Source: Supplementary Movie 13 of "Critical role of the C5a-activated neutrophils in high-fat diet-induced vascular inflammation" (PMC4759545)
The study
The authors use intravital microscopy of the femoral artery in living, anaesthetised mice to examine how leukocytes behave at the vessel surface under a high-fat diet or normal chow, and test whether the complement fragment C5a has a part in this.

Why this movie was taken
It tests C5a without the high-fat diet. A wild-type C57BL/6 male on normal chow received recombinant mouse C5a (2 µg/kg, intravenous) and was imaged about 90 min later. Rhodamine 6G, a fluorescent dye used to make circulating leukocytes visible, was injected into the opposite femoral vein. Single greyscale view, 20× water-immersion objective, left femoral artery at the level of the epigastric branch. The methods state 1 min recordings at 5 frames per second, but this file has 60 frames, so the frame interval is uncertain. No clock or scale bar.

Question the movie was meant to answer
How do leukocytes behave in the femoral artery of a chow-fed mouse given C5a, compared with vehicle?

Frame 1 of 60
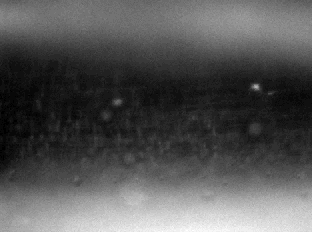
The system is a femoral artery with blood running through it: a muscular wall, lined by endothelium, encloses fast, high-shear flow, and here the vessel crosses the field as the dark band between brighter surrounding tissue. In a healthy artery that shear carries most leukocytes past the wall without contact. Capture usually requires endothelial selectins, and firm arrest requires activated leukocyte integrins binding endothelial ligands such as ICAM-1. In other work, C5a acts through C5aR1 on neutrophils, monocytes and endothelium, raising integrin activity and endothelial P-selectin. The experiment asks whether C5a alone, without a high-fat diet, is enough to make leukocytes interact with this arterial wall.

About 90 min after the presumed C5a dose, only a few rhodamine-labelled cells stand out: two compact bright ones, far apart along the vessel, and several dimmer round bodies, probably leukocytes out of focus. Their compact shape suggests slow or arrested cells, since free-flowing cells should blur into streaks, but one frame cannot separate rolling from adhesion. A short faint sliver beside the brightest cell could be a platelet, a cell fragment or part of a moving cell. Fine streaks across the vessel axis probably mark circumferential smooth muscle, which would place focus near the wall. There is no dense leukocyte carpet.

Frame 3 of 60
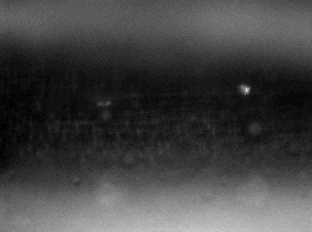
Two leukocytes are rolling along the arterial wall rather than sitting firmly arrested. The two compact rhodamine-labelled cells both move the same way along the vessel, each by roughly a cell diameter over two frames. At any plausible frame interval this is far slower than free arterial flow, so transient bonds are probably braking them; in other work, selectins such as P-selectin provide these. The brighter cell moves fairly evenly and shows a changing pattern of bright spots, which could reflect tumbling. The other goes further in the second step and now appears as two spots, either parts of one rotating cell or two small bodies. The thin sliver is gone, so it was not stably attached.

The dim round bodies near the rollers hold their positions, consistent with adherent leukocytes or fixed cells in the wall. Beside the artery, a large defocused body travels faster in the same direction, perhaps a cell in another plane or vessel. Without the vehicle comparison, rolling cannot yet be attributed to C5a.

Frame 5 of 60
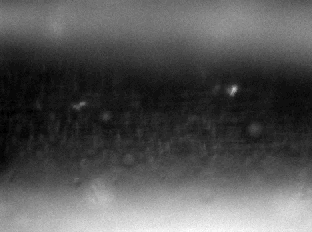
Both leukocytes keep rolling, and their different speeds suggest that each is held by a changing set of bonds. The brighter cell advances about one cell diameter over the two frames, in fairly even steps, while its bright patches rearrange. The other covers roughly twice that distance, most of it in the second step, and becomes a slanted, elongated body. Its uneven motion fits bonds breaking faster than new ones form, though two small bodies travelling together remain possible.

A faint line along much of the vessel axis, clearest in the intervening frame, is probably a free-flowing cell smeared during exposure. If so, the blood stream is many times faster than the rollers, supporting adhesive braking. The dim round bodies still do not move. A faint body just downstream of the brighter roller may be another leukocyte, but its attachment is unclear.

The large defocused body beside the artery slows, from about one cell diameter per frame to about half or less, so it now moves no faster than the rollers. It could be a slow cell in another plane, including one rolling on a part of the curved wall that is out of focus.

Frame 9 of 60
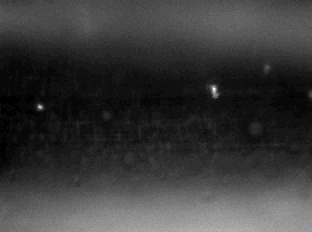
Rolling continues, and more leukocytes are reaching this stretch of wall. The brighter roller advances just under two cell diameters in four frames. The other covers about twice that, with one long step and then a short one, as expected if bonds break and re-form irregularly. It ends as a compact spot again, which favours a single tumbling or deforming cell over two bodies.

The faint body downstream of the brighter roller is probably a second roller, and a slower one: the bright cell steadily gains on it. It brightens when the two lie side by side, then is no longer separate, while the bright cell becomes two-lobed. Contact, overlap or detachment of the leader could each explain this. Another cell appears at the upstream edge and barely moves in the next frame, consistent with braking, but a further newcomer is seen only once.

The dim round bodies remain fixed. Beside the artery, a defocused body drifts against arterial flow. It lies on the opposite side of the vessel from the body that earlier moved with the flow, so it is perhaps a leukocyte in a vein running along that side only. The late dimming spans the whole field, so it is probably illumination rather than a tissue response.

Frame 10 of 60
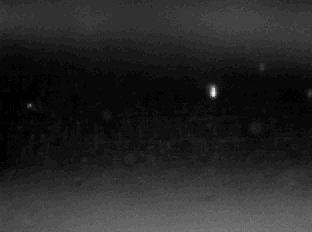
The rollers now differ sharply: the brighter leukocyte almost pauses, while the downstream one keeps moving fast. The brighter cell shifts only a small fraction of its diameter, against about half a diameter per frame before, and its two lobes become one compact body elongated across the flow. More or stronger bonds could be braking it, but a single short step is not arrest, and rotation or a second cell merging with its outline could also shift its apparent centre.

The downstream cell moves about one diameter and loses roughly half its brightness, with a faint trailing smear, whereas the brighter cell does not dim at all although the whole field does. The downstream cell may be turning, leaving the focal plane or lifting from the wall; a membrane tether is possible but unresolved. The brighter cell holding its signal fits one staying in focus at the wall, or a second cell adding to it.

Both upstream newcomers are now followed across this step: one advances modestly and the one at the field edge barely moves, so both look braked. The dim round bodies stay fixed.

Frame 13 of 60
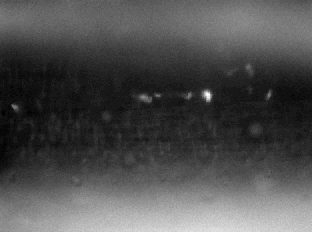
Leukocyte recruitment to this stretch of wall picks up, with several new cells appearing on or near the path of the brightest roller. That roller stays slow, covering less than one diameter in three frames, so its pause has become sustained slow rolling rather than arrest. The furthest downstream cell also slows, to under a diameter per frame, consistent with wall contact rather than detachment.

A faint body emerges from the bright cell's downstream side and separates; it may be the roller that earlier merged with its outline, or a newcomer. Another appears well ahead and moves about a diameter, with a small fragment behind it and a faint line running back. Such a file could reflect secondary capture, in which rolling leukocytes catch others, but a tether, motion blur or platelets would look similar.

Upstream, one newcomer barely moves after appearing, while two cells nearer the vessel edge roll at different speeds. The dim round bodies stay fixed. Brightening spans the field, so it is not cellular activation.

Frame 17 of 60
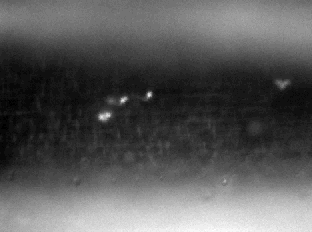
The brightest leukocyte breaks out of its slow phase, so its bonds were braking it rather than holding it in arrest. No cell remains near its earlier position. Unless it detached, it has covered at least four diameters in this interval, against less than one in the previous three frames. Several labelled bodies follow nearly the same path, pairing and separating between frames, so individual identities are uncertain. This fits rollers meeting or passing one another; shared adhesive sites or secondary capture are possible.

One bright cell ends to the side of that path, exactly where a dim round body had been sitting. It may have been deflected onto an adherent leukocyte and bound there, or simply overlap it; a single frame cannot show stable capture.

The furthest downstream roller leaves the field. Upstream, a faint two-part newcomer enters, advances about one diameter and draws together into one brighter, lobed body, as a cell would when new bonds bring it into focus at the wall. Faint axial streaks suggest fast flow continues. Turnover therefore still looks like rolling rather than firm accumulation, and vehicle comparison remains necessary.

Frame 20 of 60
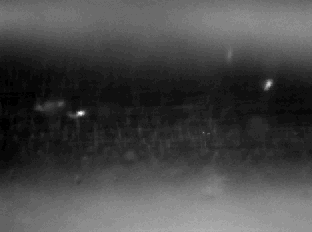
The leukocyte that seemed to land on a dim body was not captured: it rolls on, covering about two diameters over three frames in fairly even steps, so overlap or only a brief contact is the better reading. A short tail lies upstream of it by the end, which could be a trailing tether, a deformed rear or a small passenger such as a platelet.

The dim bodies themselves change in these frames. Of the three clear ones, the one it crossed fades almost from view and another spreads to nearly twice its width and grows fainter, while the third and the rollers stay sharp. A small shift of focus explains this best, so those two bodies lie at a different depth from the rolling cells: in or outside the wall, or not facing the stream as the rollers are.

Cells on the adjacent path move about three times faster and overtake it. Because the lanes are so close, differing bond numbers are a likely cause, although distance from the wall may also differ. They end as one faint, elongated shape, which could be partial lift-off, stretching or two overlapping cells.

Upstream, the lobed newcomer becomes compact and rolls just over a diameter. A faint body near the vessel's edge is probably another braked cell. No newly arrested cell is evident.

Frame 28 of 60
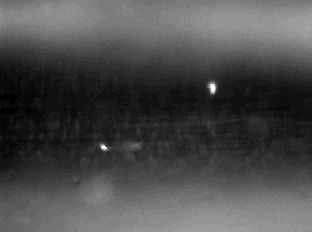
The rolling population turns over: one leukocyte stays on the wall while the downstream group is lost from it. The steady upstream roller covers about four to five diameters in eight frames, speeding up midway and then slowing, with a trailing lobe that comes and goes. That fits an off-centre cell tumbling on changing bonds, or a small passenger; its slowing is not yet arrest.

The downstream group does not end as one merged cell. Two bodies separate again, and others follow in their lane. One then smears into a long, wavy streak as it accelerates toward the downstream edge, probably because its bonds failed and it moved during the exposure. The lane then empties, so these contacts were reversible.

By the end a compact bright cell and a faint elongated one occupy a different lane, beside a fixed dim body. They appear mid-vessel, suggesting capture from the stream, although unseen rolling is possible. Defocused bodies beside the artery move in opposite directions on its two sides: one travels with arterial flow on one side, while fainter ones drift against it on the other. That supports a neighbouring vein on the counter-flow side; the with-flow body may be a slow cell on an out-of-focus part of the arterial wall.

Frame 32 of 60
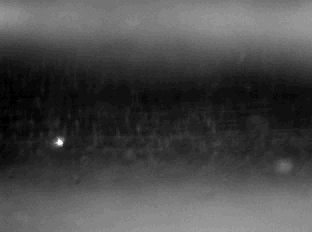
Rolling remains reversible: the roller that had been slowing does not arrest but is lost from the wall. It creeps about a third of a diameter per frame for two frames, becomes narrower, then vanishes from mid-vessel in a single step. Its last bonds probably failed and fast flow carried it away, although leaving focus could look the same.

In the other lane, the faint elongated body becomes compact and bright as it decelerates from three or four diameters per frame to little more than one, fitting a leukocyte drawn closer to the wall by new bonds. The bright cell ahead also brakes, so the follower catches up and the two travel as a doublet. They end as nearly one compact body; overlap, leukocyte contact or loss of the leader are all possible.

Near the vessel edge, defocused bodies enter from upstream at over two diameters per frame, so new cells keep arriving. The faint fixed bodies still show no added firm adhesion.

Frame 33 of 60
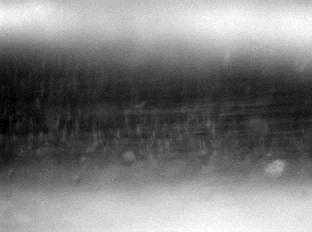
The artery keeps exchanging rolling leukocytes: one contact ends abruptly while another cell upstream is braked. The bright, nearly compact doublet, which had slowed to little more than a diameter per frame, is gone in a single step. At that speed it should still be several diameters short of the downstream edge. The field brightens and the fixed dim bodies stay visible, so dimming or a general focus shift does not explain the loss. Its remaining bonds probably failed and shear swept it away, though the cell alone leaving the focal plane is possible.

Near the vessel edge, the defocused upstream leukocyte slows from over two diameters per frame to about half a diameter. It also becomes elongated and granular, consistent with coming closer to the focal plane at the wall as new bonds form, although one short step is not arrest. Fine axial streaks mid-vessel are probably free-flowing cells smeared during exposure, so fast flow continues. The fixed bodies show no added firm adhesion.

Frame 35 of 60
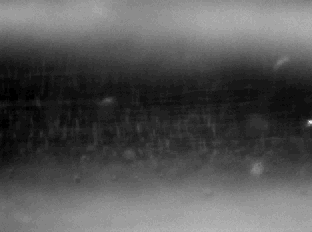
The wall keeps recruiting rolling leukocytes. The granular cell near the vessel edge now rolls steadily at a little over half its own diameter per frame for two frames, so its earlier braking was real. It also becomes rounder and more compact. Its steady pace suggests bonds forming about as fast as they break, without progressing to arrest.

A small bright cell appears mid-vessel where the previous frame showed none, then advances slowly and becomes elongated and dimmer. This is probably capture from the stream, since a long, wavy streak from a fast cell lies upstream in the same lane. Along the opposite edge, one roller advances steadily and changes from compact to slanted, consistent with tumbling, while a fainter one ahead is lost. Another bright cell enters upstream.

Beside the artery, a defocused body again moves against arterial flow, on the same side as the earlier counter-flow bodies. That repeated pattern strengthens the neighbouring-vein explanation for that side. The fixed bodies stay put, again without added firm adhesion.

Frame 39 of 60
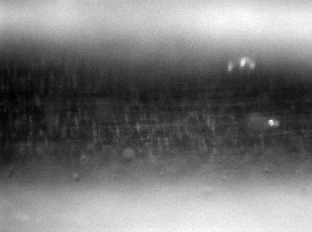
The wall brakes some leukocytes while losing others, so attachment depends on each cell's local bonds. The slanted roller along one vessel edge slows from over a diameter per frame to under half and becomes compact, fitting stronger adhesion as it nears the wall. In the last frame it is an arch of three bright parts over two diameters long. Fast arrivals joining it, by chance or secondary capture, are more likely than one cell stretching so abruptly, but one frame cannot settle this.

The bright upstream cell rolls in at about a diameter per frame, trails a lobe, then slows slightly beside a fixed dim body; it has not stopped.

By contrast, the small mid-vessel cell spreads into a faint arch as it accelerates and disappears. The granular roller on the other edge does the same, jumping over two diameters before vanishing, so its steady rolling was temporary. Both probably detached, although lifting out of focus is part of the same picture. No firm arrest is evident.

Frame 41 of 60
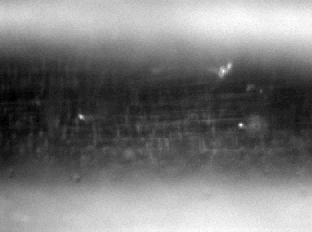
Leukocytes are bunching behind a braked leader near one vessel edge. The leading part of the three-part arch moves less than a diameter, then almost stops, while the parts behind close up on it, leaving a compact two-lobed cluster. That supports several cells catching a slow one over a single stretched cell. The third part is no longer separate: it may have merged, or been swept away, since a faint wisp and a faint body lie downstream in the same lane. Cell-to-cell contact or shared adhesive sites could hold the group, but two frames do not prove arrest.

The mid-vessel roller creeps over the fixed dim body, then jumps more than two diameters past it as a smaller, brighter spot, so its braking was temporary. A tailed cell appears far downstream and two faint bodies upstream, each seen only once, so capture is unproven. Sharper axial streaks are consistent with fast flow continuing.

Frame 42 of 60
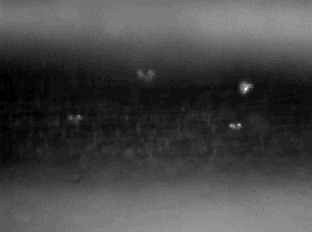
Adhesion stays reversible: the bunched leukocytes leave the wall in one step while another cell upstream is braked. Having almost stopped, the two-lobed cluster is now gone from its site, so close contact did not turn it into a firm arrest. A faint two-lobed body downstream in that lane could be the cluster swept six or seven diameters along. It could as easily be the faint body already there, which would have moved only about one diameter. Loss of focus is a further alternative for the cluster.

One of the faint upstream bodies advances about half a diameter and becomes bright and compact despite the dimmer field, fitting a leukocyte drawn into focus at the wall by new bonds. The small speck that lay just upstream of it, behind it in the flow, is no longer separate and may have caught up and joined it.

The mid-vessel roller, which had just jumped past the fixed body, slows again to about half a diameter and shows two lobes, consistent with tumbling. The far downstream tailed cell also creeps forward, so it is a slow roller.

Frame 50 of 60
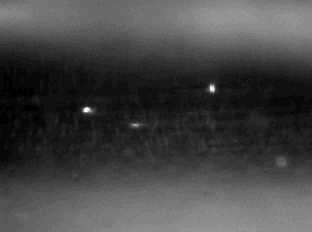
The wall keeps its hold on one slow leukocyte while its close companions let go. The compact cell braked near the upstream end covers only about three diameters in eight frames and barely moves in the last step, though that is not yet arrest. A lobe on its downstream side separates into a second body, so this was probably two leukocytes; that leader then stretches into a streak and is lost.

In the neighbouring lane, a bright newcomer enters with a tail pointing downstream, slows and rounds up, then smears into a long streak. A faint line links the streak to a spot far downstream, which is bright and slow by the last frame. One cell may have broken free and been recaptured, although a separate cell is possible.

The lower roller alternates short steps with jumps of two diameters, as expected if few bonds hold it. The two-lobed body near the other edge rolled slowly for several frames before being lost, and the far-downstream roller is gone too.

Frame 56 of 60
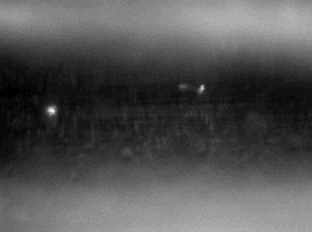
The artery holds two leukocytes in slow rolling while a third, less securely held, is lost. The upstream cell covers only about one diameter in six frames, so it creeps along rather than being firmly arrested. The bright downstream cell, possibly the recaptured one, slows progressively, from about two-thirds of a diameter per frame to a small fraction of one, until it is as slow as the upstream cell. It elongates, shows two lobes and then rounds up, which fits one cell tumbling as its bonds strengthen. By contrast, the lower roller advances well over a diameter in one step, fades and disappears, probably because its few bonds failed, although loss of focus is possible.

In the last frame a faint body appears just downstream of the slow upstream cell, with a thin bridge between them. It could be a leukocyte briefly tethered to that cell, a shed companion or one passing by.

Near the lower vessel edge, two defocused bodies meet and then fade, so no lasting capture is shown. The fixed dim bodies that can still be seen remain, without added firm adhesion.

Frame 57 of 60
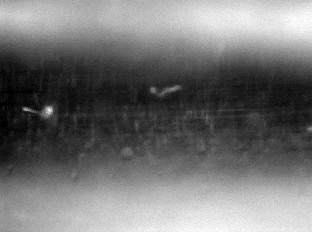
The upstream leukocyte that had been creeping now breaks loose, so its slow rolling was not progressing to arrest. It leaves its site and most likely reappears about three diameters downstream as a slanted, elongated body, with a small round body just ahead. Both have shifted by about the same distance, which supports a physical link between that cell and the faint companion seen in the last frame, although two cells moving together by chance are possible. Stretching under shear or movement during the exposure could explain the elongation. In flow-chamber work, the breaking of a single tether makes a rolling neutrophil jump forward (PMC4928115), though over far shorter distances than a full release.

The bright downstream cell keeps creeping at about a third of a diameter per frame, so its bonds still hold. A thin process with a brighter tip now extends about two diameters downstream. In the same chamber work, neutrophils rolling at high shear form tethers behind them and slings in front (PMC4928115), but a fragment, platelet or passing cell smeared on leaving contact is at least as likely.

Another cell appears at the upstream edge. Fine axial streaks fit continued fast flow.

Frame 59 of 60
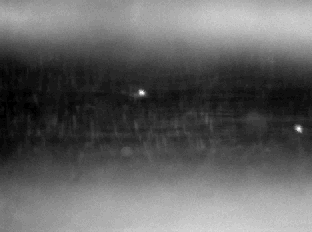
The wall lets go of its downstream roller while the stretched pair upstream is braked again. The bright cell that had been barely creeping jumps to the downstream edge as an elongated body, then leaves the field. Its secure hold was therefore temporary. The thin process ahead of it is no longer separate, so I still cannot tell a sling from a fragment or passing cell.

Upstream, the slanted body closes up on the small round one, which hardly advances. Together they form a compact V, then a single bright spot moving less than a diameter per frame. This strengthens the case for a physical link, perhaps recoil of one stretched cell after new bonds brake its front, though one cell catching another remains possible.

The newcomer at the upstream edge rolls in at about half a diameter per frame, changing from granular and elongated to compact. It brightens while the field dims, consistent with being drawn into focus at the wall. The fixed bodies remain, with no new firm arrest.

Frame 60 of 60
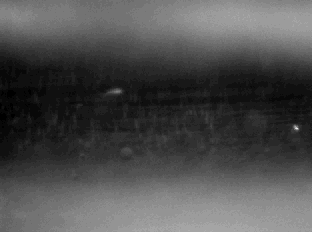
The leukocyte that had closed up into a single bright spot breaks loose again, so its new bonds braked it only briefly. It jumps more than two diameters downstream, against less than one in the previous step, and becomes a slanted, elongated body tapering downstream. Acceleration during the exposure as bonds failed could draw it out this way; stretching under shear or a leading process would look similar. No separate companion is visible, which slightly favours one deformable cell, though two tightly joined cells remain possible.

The upstream newcomer slows to about a third of a diameter and stays compact, so its bonds are still braking it without proven arrest. The fixed dim bodies that can still be seen remain in place relative to the wall.

The movie thus ends with repeated, reversible rolling and no clear new firm adhesion. In the paired vehicle recording almost no leukocyte rolls: one cell sits still throughout and another appears only briefly, while streaks show fast flow. The contrast fits C5a promoting early contact with the arterial wall, although one recording from each treatment cannot prove it.

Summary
The arterial wall repeatedly brakes leukocytes for short periods, then loses them to fast flow. Selectin bonds probably do the braking, while activated integrins would be needed for firm arrest. Neither was labelled. Times are frame numbers because the interval is uncertain.

In frames 1–9, two leukocytes rolled at about half to one and a half diameters per frame. Recruitment picked up by frame 13, with several cells near one path, and that downstream group had gone by frame 28. Two further rollers were lost by frames 32–33, but new ones kept arriving. Cells bunched behind a slow leader in frames 39–41, then left that site in frame 42. One cell crept about one diameter in frames 50–56, broke loose at 57, was braked by 59 and jumped again at 60. Axial streaks fit continued fast flow. Dim round bodies stayed fixed to the wall, but two of the three clear ones blurred at frames 17–19 when focus shifted slightly. No clear new firm adhesion appeared.

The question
In this chow-fed, presumably C5a-treated mouse, leukocytes mainly roll along the femoral artery with irregular speed and turn over. On average between two and three compact moving bodies were detected per frame. The paired vehicle recording, judged the same way, shows almost none: one cell stays still through all 60 frames, another appears briefly in frames 49–50, and fast streaks show that flow and labelled cells were present. A four-week chow recording also shows none, and a four-week high-fat recording about twice as many as here. So C5a without the diet goes with clear leukocyte contact, fewer cells than in that high-fat vessel.

The comparison supports a C5a effect but does not prove it: there is one recording per condition, and focus and lighting differ. The effect seen is rolling, and the one cell held throughout is in the vehicle artery. In earlier femoral artery work a cell counted as adherent if it did not move for 3 s (PMC3098847); without a known interval, briefly paused cells here cannot be scored that way, and absolute velocities cannot be given. Some disappearances could be cells leaving focus.

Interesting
First, leukocytes travel in files and bunch (frames 13, 39–41). This could mean secondary capture by rolling cells or platelets, or shared adhesive patches. Confidence is moderate for bunching, low for mechanism. Faster two-colour imaging of leukocytes and platelets, with PSGL-1, L-selectin or P-selectin blockade, would separate these.

Second, one rolling body stretches, closes up and elongates again (frames 56–60). Neutrophils rolling at high shear form tethers behind and slings in front (PMC4928115), so a deformable cell could resist arterial shear this way, although two cells or motion blur remain possible. Confidence is low. Short-exposure imaging with a membrane label and neutrophil or monocyte markers would test it.

Third, the dim round bodies move only with the wall, and two of them blur at frames 17–19 while the rollers stay sharp. They therefore lie at a different depth from the rollers, which makes luminal adherent leukocytes less likely for those two; cells within or outside the wall that took up dye are possible. Confidence is high that they are attached to tissue, moderate about depth, low about identity. Z-stacks with CD45 and endothelial labels, including before C5a, would identify them.

